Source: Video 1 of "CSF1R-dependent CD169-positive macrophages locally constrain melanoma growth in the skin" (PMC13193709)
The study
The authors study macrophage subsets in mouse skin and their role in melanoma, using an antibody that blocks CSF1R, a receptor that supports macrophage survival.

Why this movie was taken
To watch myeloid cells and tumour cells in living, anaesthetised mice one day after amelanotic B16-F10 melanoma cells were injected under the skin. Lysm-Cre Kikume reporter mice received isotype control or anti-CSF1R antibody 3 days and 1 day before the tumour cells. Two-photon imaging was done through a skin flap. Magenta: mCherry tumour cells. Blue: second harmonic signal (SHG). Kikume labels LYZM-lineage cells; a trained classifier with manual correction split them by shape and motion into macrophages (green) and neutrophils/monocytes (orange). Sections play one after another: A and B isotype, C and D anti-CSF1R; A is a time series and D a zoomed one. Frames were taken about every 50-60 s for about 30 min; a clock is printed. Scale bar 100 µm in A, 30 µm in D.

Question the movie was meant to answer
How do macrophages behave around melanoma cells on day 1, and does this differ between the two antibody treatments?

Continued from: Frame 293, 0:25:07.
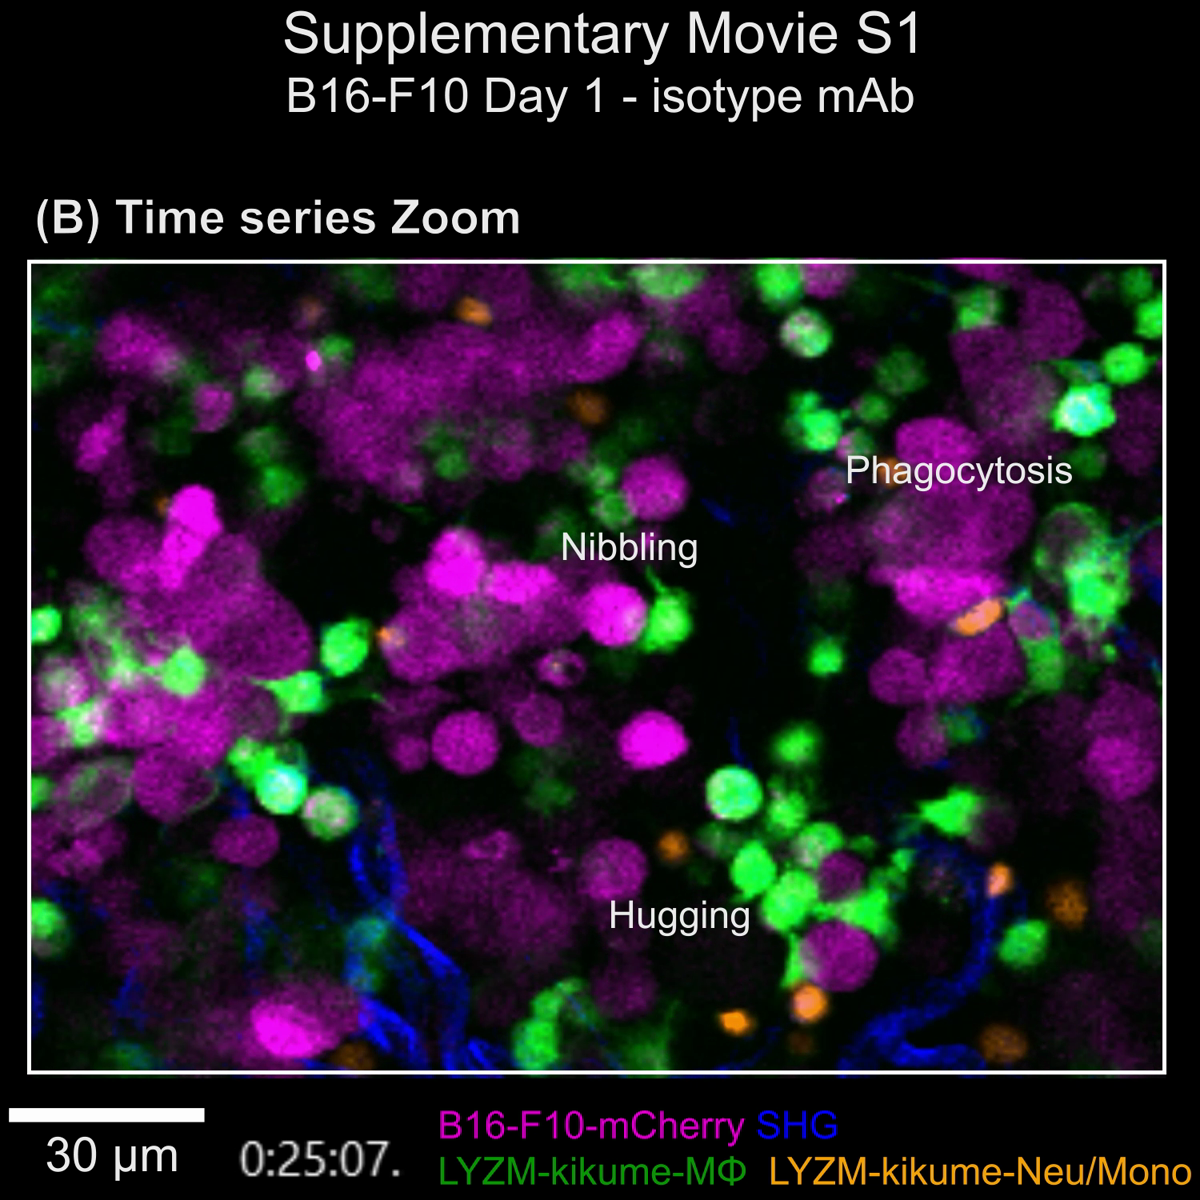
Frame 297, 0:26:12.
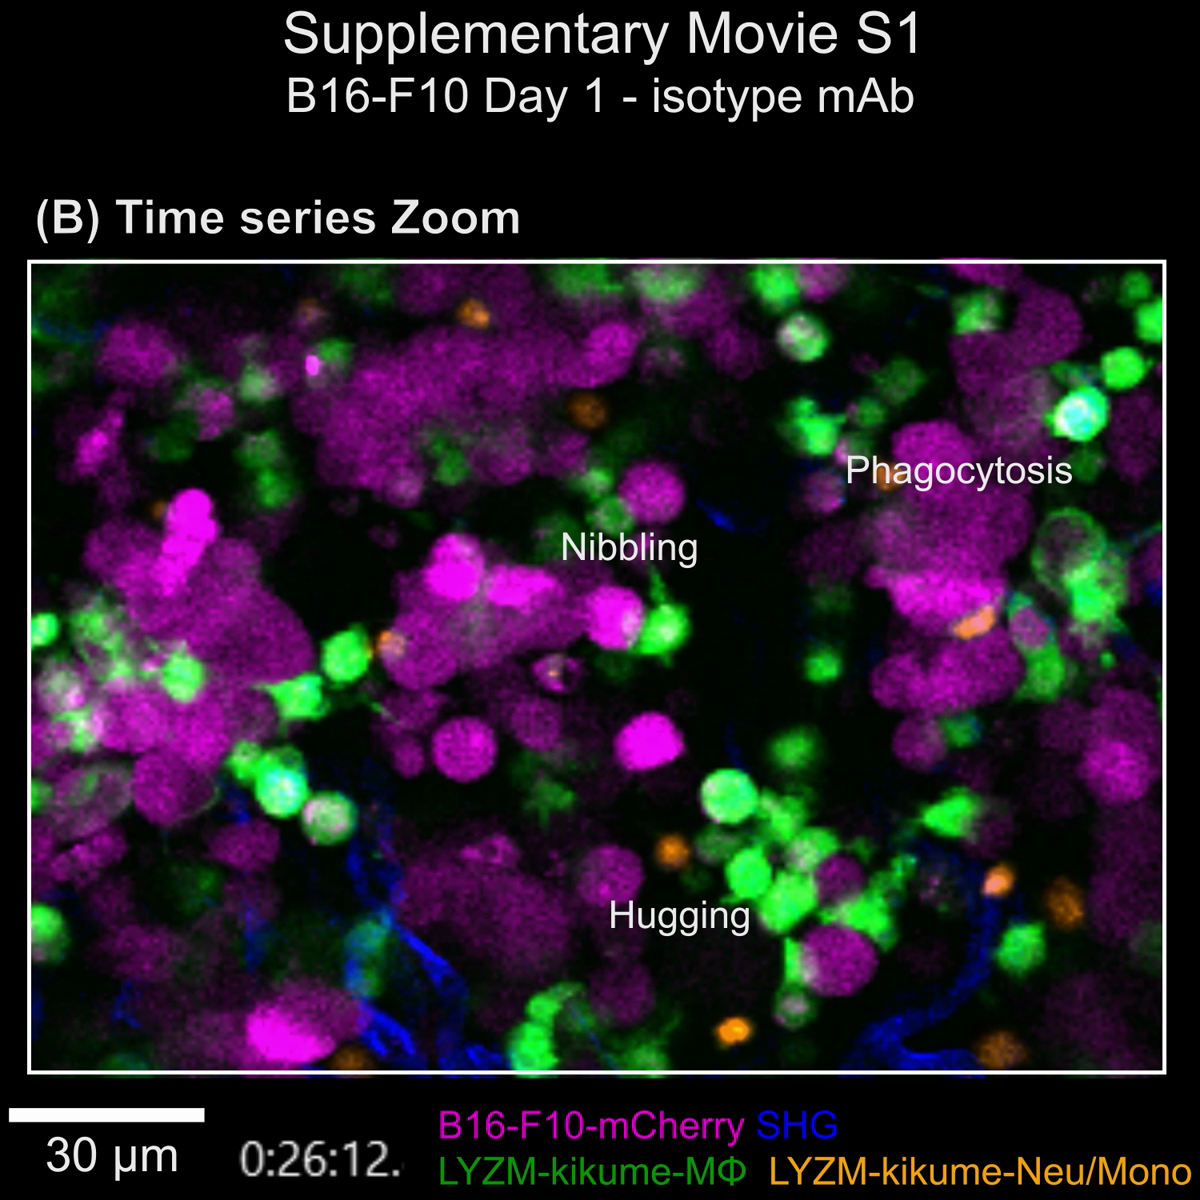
The melanoma contacts hold over this minute, and the most informative change concerns cell identity. The supposed neutrophil/monocyte beneath the larger tumour cell at "Hugging" is again a pale body at the end of the macrophage there, in nearly the same place. A changed classification therefore explains its appearance at 25:07 better than the crawl I considered. It could be a macrophage lobe or a separate cell, and its dim mCherry overlap does not establish uptake.

At "Nibbling", the pale overlap returns at the tumour cell's edge as nearby collagen dims, again favouring a depth effect over a bite. The macrophage keeps its outward spike and its contact. The "Phagocytosis" macrophage keeps its rim around the same dim cargo, and the second macrophage stops beside it, still bordering its mCherry body.

Beside the central clump, the formerly elongated macrophage stays compact, so its retraction lasts at least this long. A neutrophil/monocyte between it and the neighbouring tumour clump looks larger and rounder, but refocusing could explain that without arrival.

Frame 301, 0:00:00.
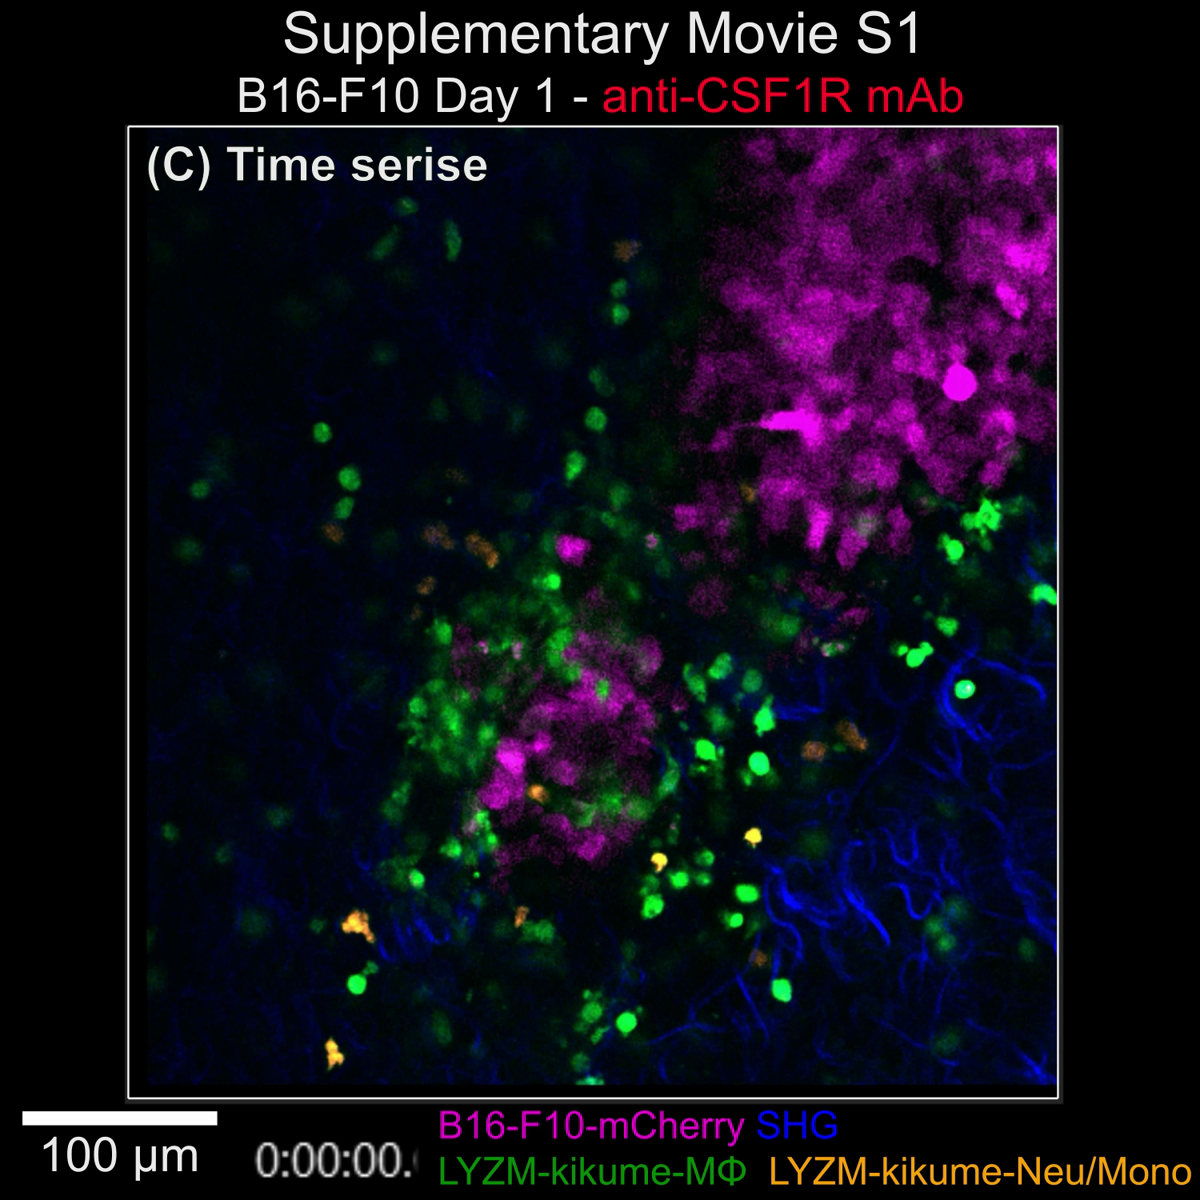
After CSF1R blockade, cells classed as macrophages are still present around the melanoma graft, but they lie mostly outside the main tumour mass. This is a different mouse, so the contrast with 26:12 is between treatments and not a change over time. The large mCherry mass is nearly free of Kikume cells inside, with a few macrophages along its collagen-facing edge. A smaller tumour patch nearby is bordered by many macrophages, some overlapping it. Most bright macrophages look compact and rounded at this scale. Neutrophils/monocytes are sparse, singly or in small clumps away from the large mass.

Depletion is therefore incomplete, at least among cells given this label. The remaining macrophages may be less dependent on CSF1R or newly derived from monocytes; some could be misclassified, as sorting uses shape and motion. The empty tumour interior could reflect lost macrophages, poor entry into a packed graft, or simply the region and depth sampled, so one field cannot measure depletion. The time series can test whether these cells probe and hold contacts as in the isotype mouse.

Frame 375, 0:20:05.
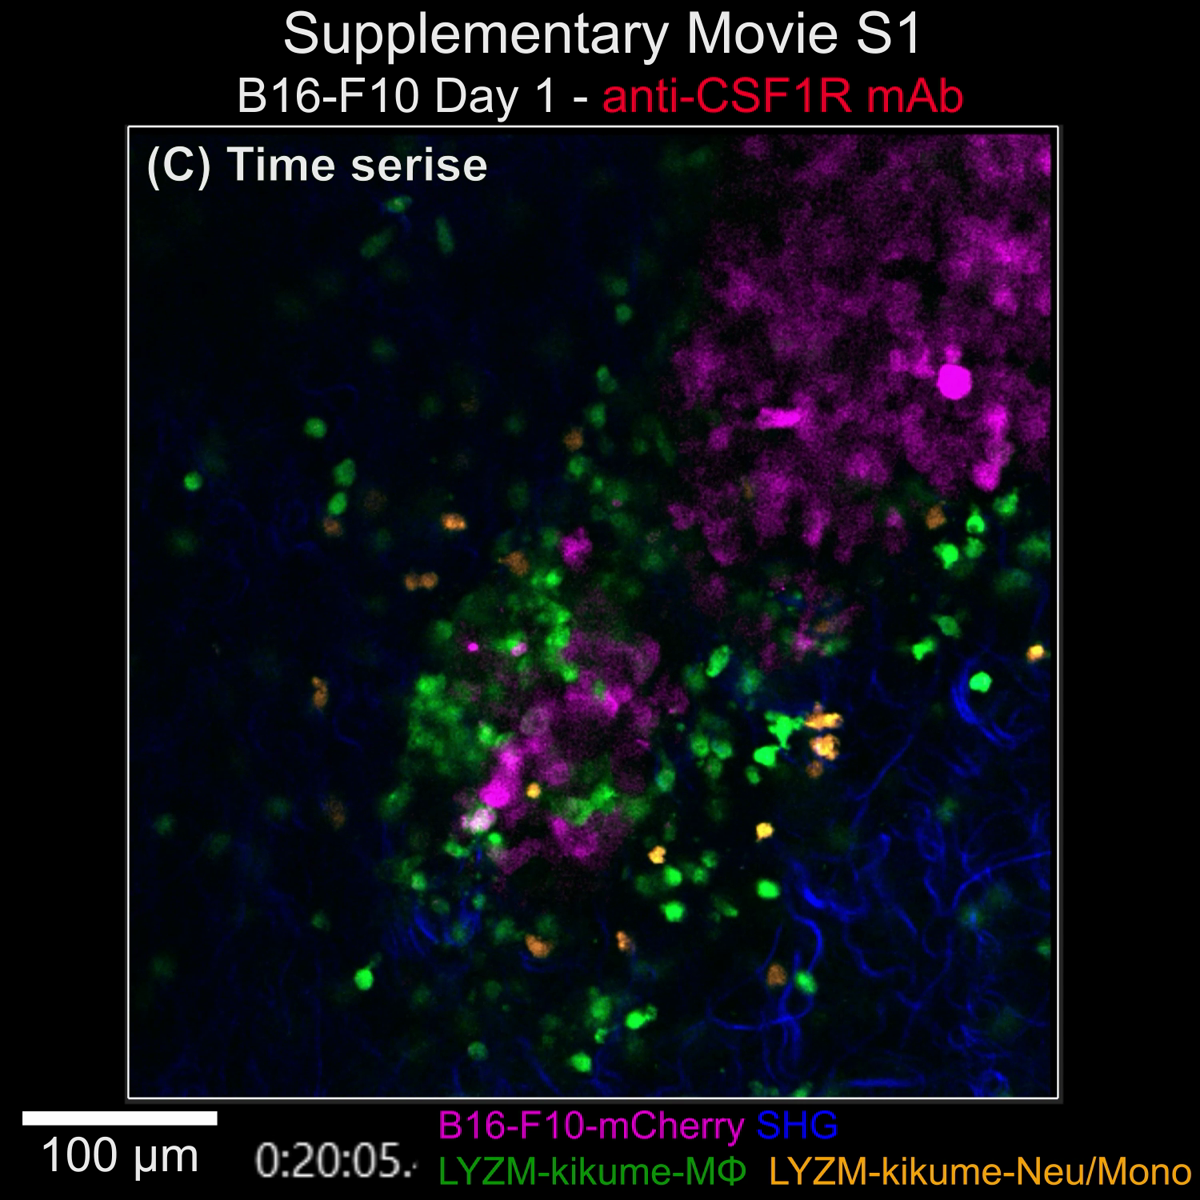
After CSF1R blockade, the remaining macrophages also stay largely in place over 20 minutes, around the melanoma cells and not within the large mass. Its interior stays nearly free of Kikume cells while its mCherry dims with a slow change in depth, so no entry is seen. Where the collagen meets the mass, an irregular macrophage cluster resolves into separate rounded cells, probably by reshaping and small movements. Other macrophages there shift about 10 µm, but neighbours move with them, which suggests tissue drift over crawling.

Neutrophils/monocytes change more. One appears among those macrophages by about 2 minutes and crawls steadily toward the mass. Beside a spiky macrophage near the smaller patch, two dim cells become a bright group from about 13 minutes. Local recruitment would fit, as would refocusing, since cells were already there. Two others farther away fade out.

The strongest uptake candidate is at the smaller patch's edge. A Kikume cell there holds faint mCherry from the start. From about 11 minutes a bright mCherry body, roughly 6 by 9 µm, lies pressed against it; by 20:05 little of that body remains outside, while mCherry within the Kikume cell has brightened. Ingestion would fit, but the plane moves in depth, so the body may instead pass out of focus. Blockade has not abolished macrophage–tumour contact here.

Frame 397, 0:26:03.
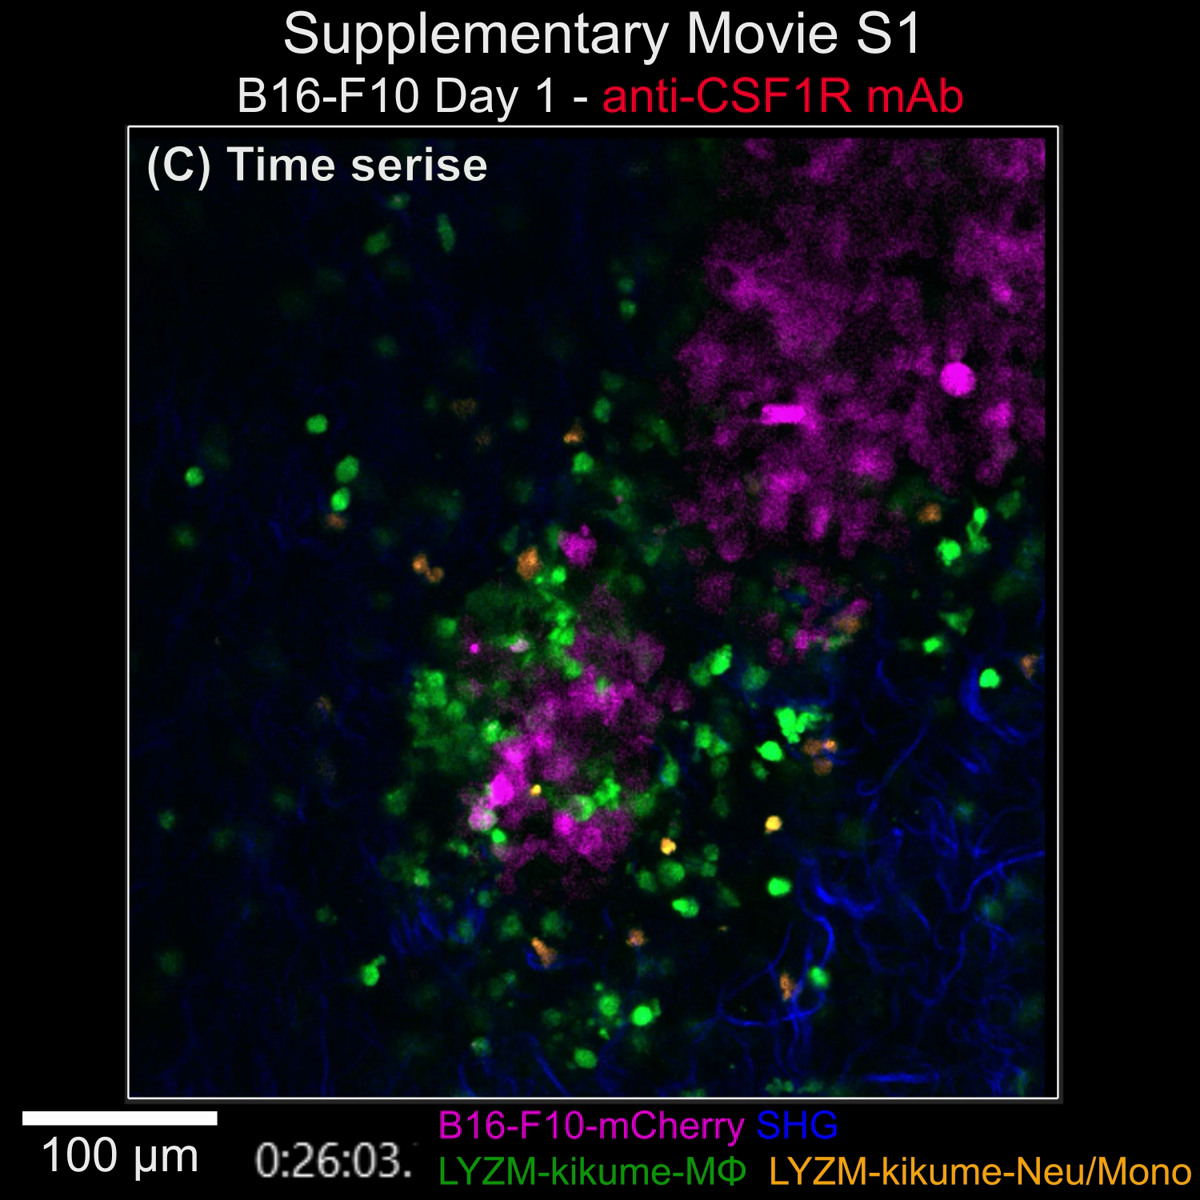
The macrophages left after CSF1R blockade still reshape locally, most clearly beside the smaller tumour patch. The spiky macrophage there widens by roughly 8 µm toward its neutrophil/monocyte neighbours, mainly after 23 minutes, as its upper neighbour dims and disappears. A protrusion could have grown into that place, or part of a neighbour could have been reclassified as macrophage, as I suspected at 26:12 in the isotype mouse. The rest of the group also dims, so refocusing now explains its earlier brightening at least as well as recruitment.

At the smaller patch's edge, the Kikume cell and the mCherry body beside it now appear as one round profile, about 13 µm across at 23:12, with mCherry inside and Kikume mixed in and around its edge. The mCherry dims a little afterwards but stays. This strengthens the case for uptake of tumour material after blockade, although one shifting plane cannot separate a phagosome from two stacked cells.

Where collagen meets the large mass, one rounded macrophage lengthens toward the one below, probably through cytoskeletal remodelling. Many cells and the collagen shift together by about 5 µm, so crawling by macrophages is limited, and none enters the mass. Compared with isotype, the clearer contrast remains macrophage placement around the large mass; local motility is not obviously lost.

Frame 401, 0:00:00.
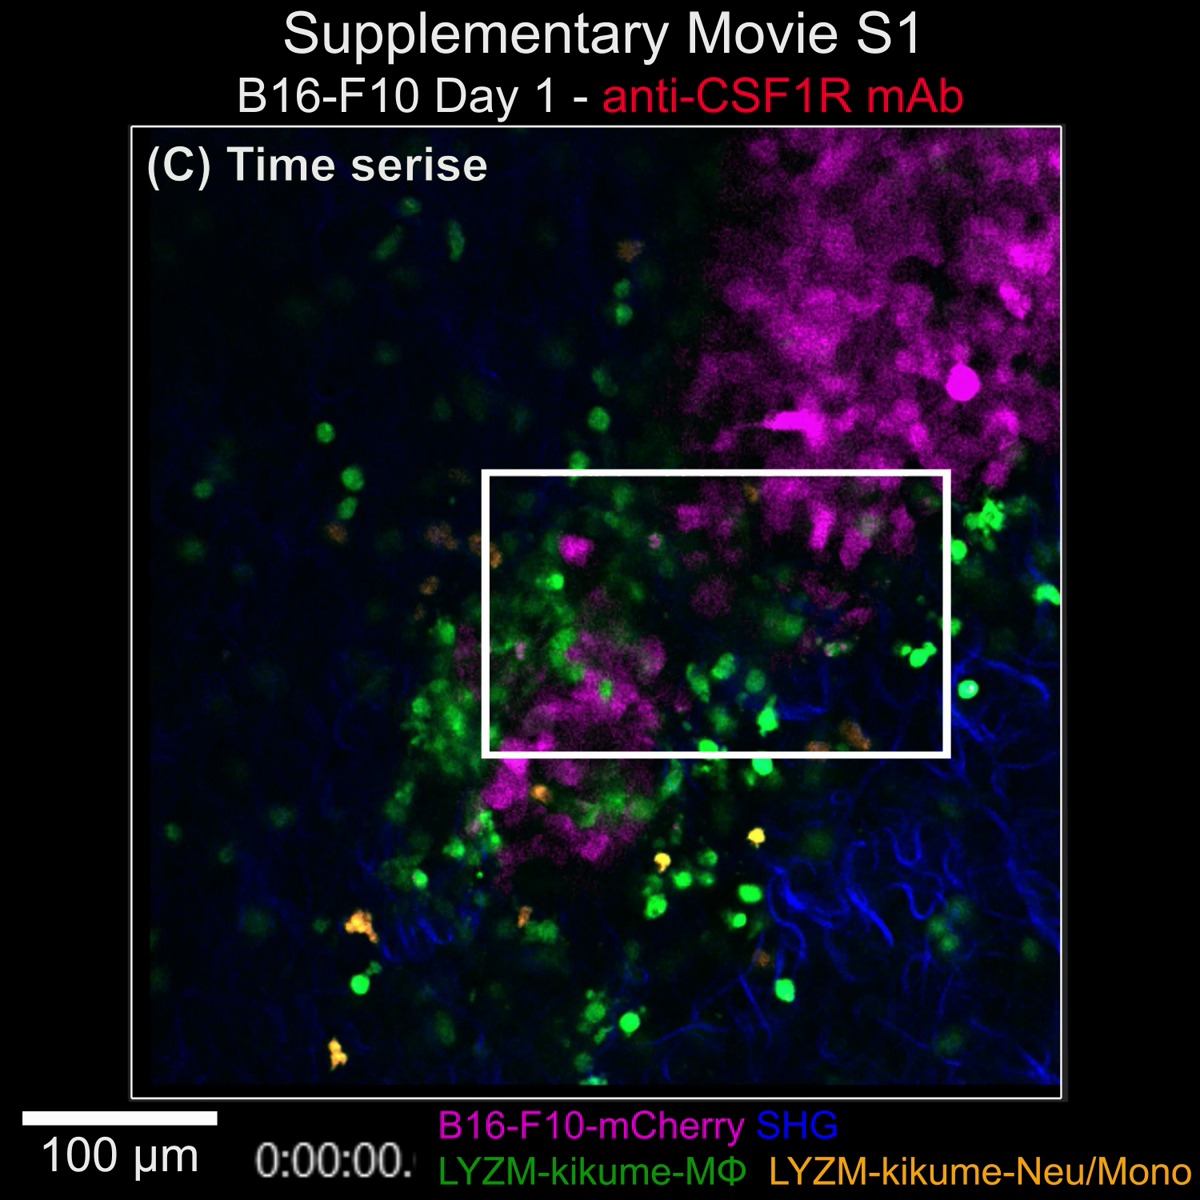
The remaining macrophages border two unlike tumour fronts, which the box on this replay brings together: the smaller patch, where they crowd against and over the melanoma cells, and the ragged edge of the large mass, where few are seen. The clock restarts, so differences from 26:03 are start against end of the same half hour.

At the large mass's fringe, a faint pale Kikume–mCherry overlap lies among the tumour cells, and small pale spots sit on the detached cells below. My "nearly free" description therefore holds for the interior better than for this fringe. Contact, ingested debris or overlap in depth could each produce these signals.

The spiky macrophage is narrower here than at 26:03, consistent with its later widening. A neutrophil/monocyte seen over the detached tumour cells at 26:03 is absent at this start, so it may have crawled in, come into focus or been reclassified.

